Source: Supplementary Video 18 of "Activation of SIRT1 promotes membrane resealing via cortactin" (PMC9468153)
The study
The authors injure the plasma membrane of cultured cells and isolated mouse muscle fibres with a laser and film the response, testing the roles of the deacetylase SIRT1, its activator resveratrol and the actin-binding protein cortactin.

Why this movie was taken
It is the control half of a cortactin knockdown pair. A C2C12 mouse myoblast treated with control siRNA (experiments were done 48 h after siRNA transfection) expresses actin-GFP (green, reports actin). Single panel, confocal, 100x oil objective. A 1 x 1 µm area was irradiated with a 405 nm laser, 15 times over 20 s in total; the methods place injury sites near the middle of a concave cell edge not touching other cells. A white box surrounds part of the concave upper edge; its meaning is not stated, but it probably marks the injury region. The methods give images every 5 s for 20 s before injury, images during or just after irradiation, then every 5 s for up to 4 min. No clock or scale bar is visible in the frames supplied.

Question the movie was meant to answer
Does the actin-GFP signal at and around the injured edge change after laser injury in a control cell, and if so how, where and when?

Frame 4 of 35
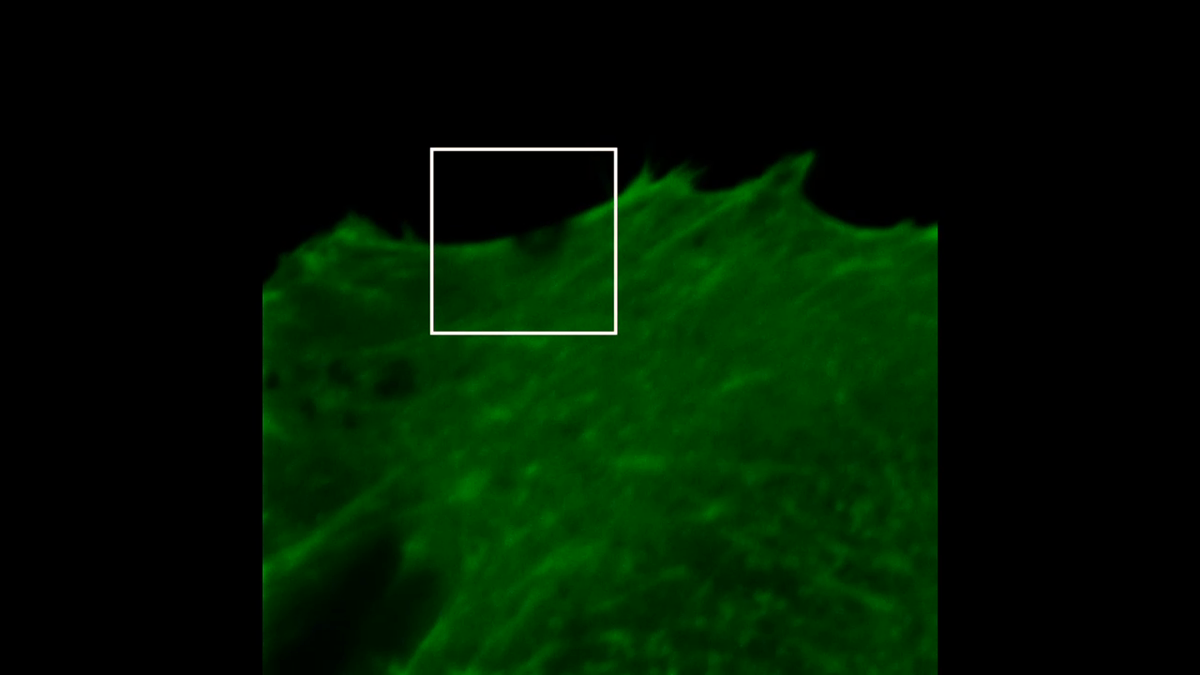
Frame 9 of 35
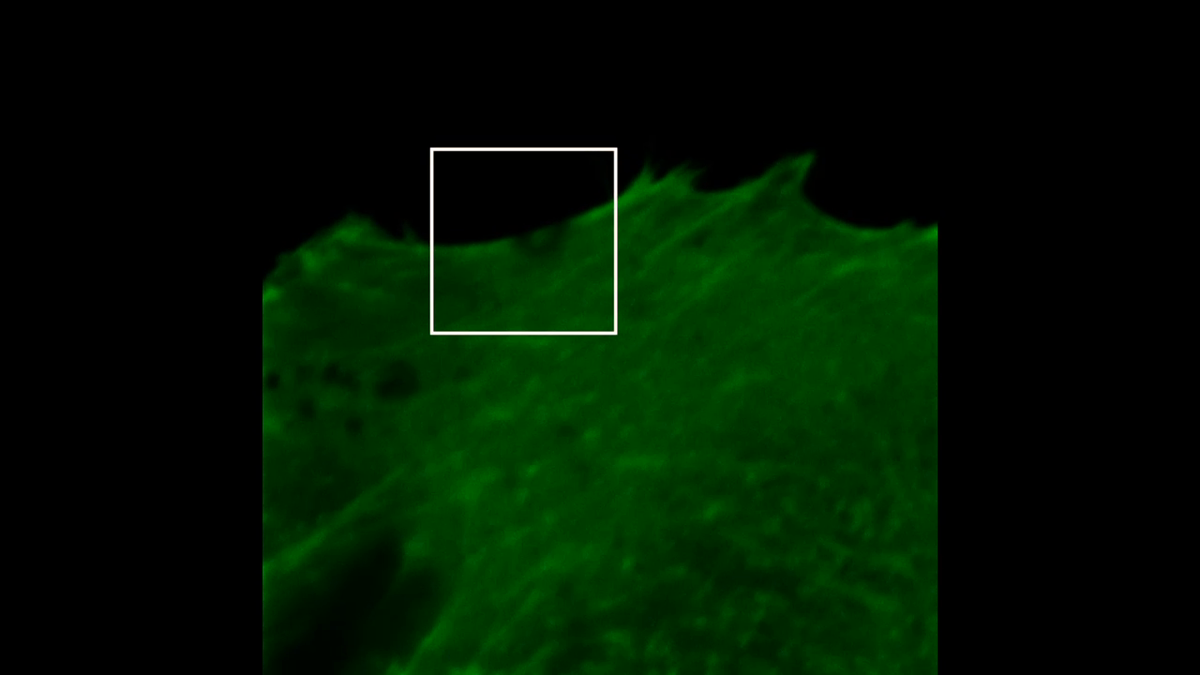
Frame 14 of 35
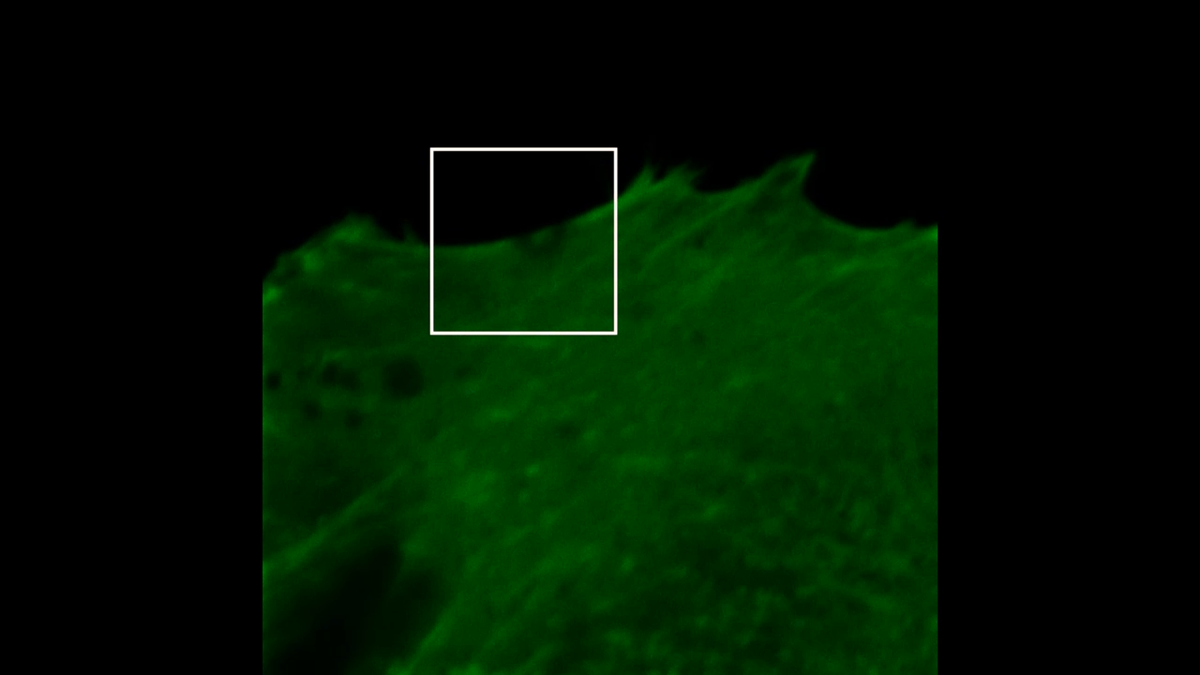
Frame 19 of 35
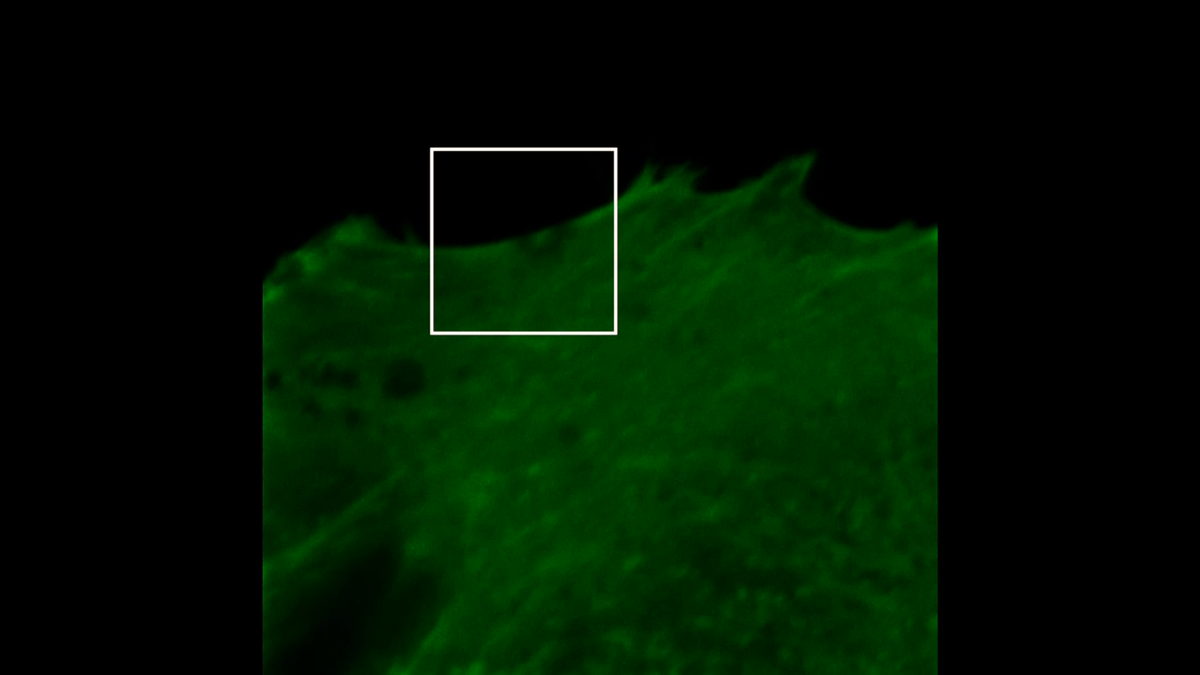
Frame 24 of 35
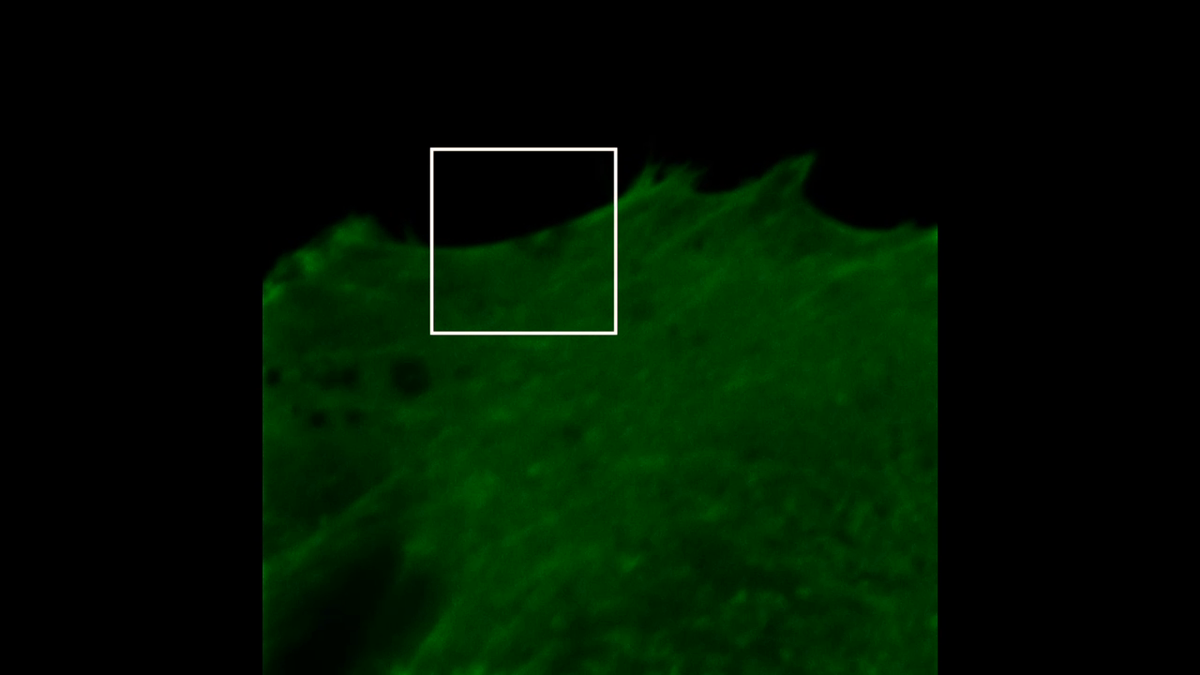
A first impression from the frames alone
Actin-GFP returns from the centre of the wound outward, as a compact patch inside a persistent actin-poor halo. Frames: after the loss at frame 3, a small patch is the first part of the zone to recover. It brightens gradually to about frame 23 and then holds, while the ring of cytoplasm around it stays dimmer. Established: simple refilling of a bleached or emptied zone by soluble actin should brighten the rim first or become uniform within seconds. Inference: something made at the strike site retains actin, such as newly nucleated branched filaments, an actin coat on a vesicle or membrane plug, or a repair cap. The halo could be a zone of active cortical clearance or of slowly exchanging bleached filaments. The patch only matches or slightly exceeds nearby cytoplasm, so the spatial order is the surprising part, not the amount.

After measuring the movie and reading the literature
Actin patch regrows at one laser wound's centre
In one cell hit by a laser at its edge, fluorescent actin came back fastest in a small spot at the strike point, while the darkened zone around it refilled slowly and only partly; the paper already marks this spot with an arrow.

What cannot be tested comes first. No volume marker, bleach-only exposure or patch FRAP exists here, so new actin assembly cannot be separated from faster exchange or local thickening. Repetition also went mostly against a general claim: of five other actin-GFP movies, none shows the clear patch-in-halo. One has a weak central bump, but in a Sirt1-knockdown cell (V16), and it is faintly present from the first post-injury frame. The DMSO cell has an off-centre hump and the resveratrol cell fills its whole gap. The cortactin-knockdown cell has no central patch, as a repair reading predicts, but that is one cell. The cytochalasin cell retracts.

In the movie itself the observation holds. Actin-GFP vanishes from a bowl at the cell margin at frame 3. A spot within 5 pixels of the centroid of the loss then rises from 0.35 to 1.21 of distant cytoplasm by frame 23 and holds, while the ring 13-18 pixels out reaches 0.73. Raw counts nearly triple as the rest of the cell fades. The spot's single-frame contrast is not unusual for this textured cell, but its growth is: none of 683 undamaged interior and edge sites grew even half as much.

The reader's wording needs trimming. Recovery does not travel outward; the patch widens from 15 to 19 pixels. Outside the core, shells from 13 to 34 pixels all regain about 25-33% of their loss, with the rim slightly ahead early on. That is what slow refilling or slow exchange of a bleached field gives, so a cleared cortical zone is unnecessary, although bleaching and true loss cannot be distinguished. Only the core needs an extra cause. I favour local assembly or retention at about 60%, for this cell only.

The source paper already has the main point. Fig. 4d shows this cell with an arrow on this spot at 40 s, described as actin accumulation at the injury site and reduced by cortactin siRNA. The plotted semicircle average merges spot and halo, and I found no description of the split in the text, Figs 3-4 or S3-S7. Elsewhere, Dictyostelium assembles actin de novo at small laser wounds, HeLa wounds gain F-actin uniformly, and a review places early F-actin beneath the annexin cap in muscle. What remains is a focal geometry seen clearly once: real, already marked by the authors, and of low interest.

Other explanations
1. Faster exchange in an ablated core: the laser destroyed filaments at the centre, so unbleached actin replaces material there faster than in intact bleached filaments around it. About 20%. For: the largest one-frame rise is the first (22% core, 10% halo). Against: it keeps rising for 20 frames and ends slightly above the surround. It merges with the best reading if new filament ends drive assembly.
2. Local thickening, membrane heap or organelle, giving more actin-GFP volume without assembly. About 12%. For: no volume marker; small late blebs in V11. Against: gradual growth at a fixed place.
3. Active cortical clearance making the halo (may coexist with the patch). About 5%. Against: the halo brightens from frame 4 on, and shells from 13 to 34 px recover similar fractions. Not excluded, because bleaching and loss cannot be told apart.
4. Autofluorescent or photoconverted debris. Under 2%. Against: nearly absent at frame 3, then grows.
5. Drift, normalisation or display artefact. Under 1%.

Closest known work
Nearest: PMC9468153 (opened), the source. Same cell, same spot, arrowed as actin accumulation. Left as new: only the radial split between spot and halo, in one cell.
PMC9564287 (opened, passages): Dictyostelium cells with about 0.5 µm laser wounds assemble actin de novo at the wound site, without cortical flow, transiently at 2.5-24 s. Same: focal actin at a small laser wound. Differs: organism, lifeact probe, faster and transient, drug tests done.
PMC6636100 (opened, passages): laser-wounded HeLa cells gain F-actin uniformly over the wound, without concentric zones. Differs: no central focus.
PMC8509258 (opened, passages; review): in muscle, F-actin gathers within about 14 s beneath the annexin repair cap, in a so-called clearance zone. Differs: no annexin imaged here. The primary paper (Demonbreun 2016) was not read; the id tried was not available.
PMC7565960 (opened, passages): annexin A2 and dysferlin in muscle repair; no matching actin pattern in the passages seen.

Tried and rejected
- Noise or cell texture: single-frame contrast did not settle it; growth over time did, 0 of 683 sites.
- Outward-spreading recovery: patch width only 15 to 19 px.
- Halo as a special clearance zone: not needed, since fractional recovery is similar from 13 to 34 px; not excluded.
- Drift or normalisation: under half a pixel; raw counts rise.
- General pattern in this experiment: not supported, 0 of 5 other movies clear.
- V10's first edge fit failed (all zeros) and was refitted.
- V11 as a no-polymerisation control: unusable, edge retracts.

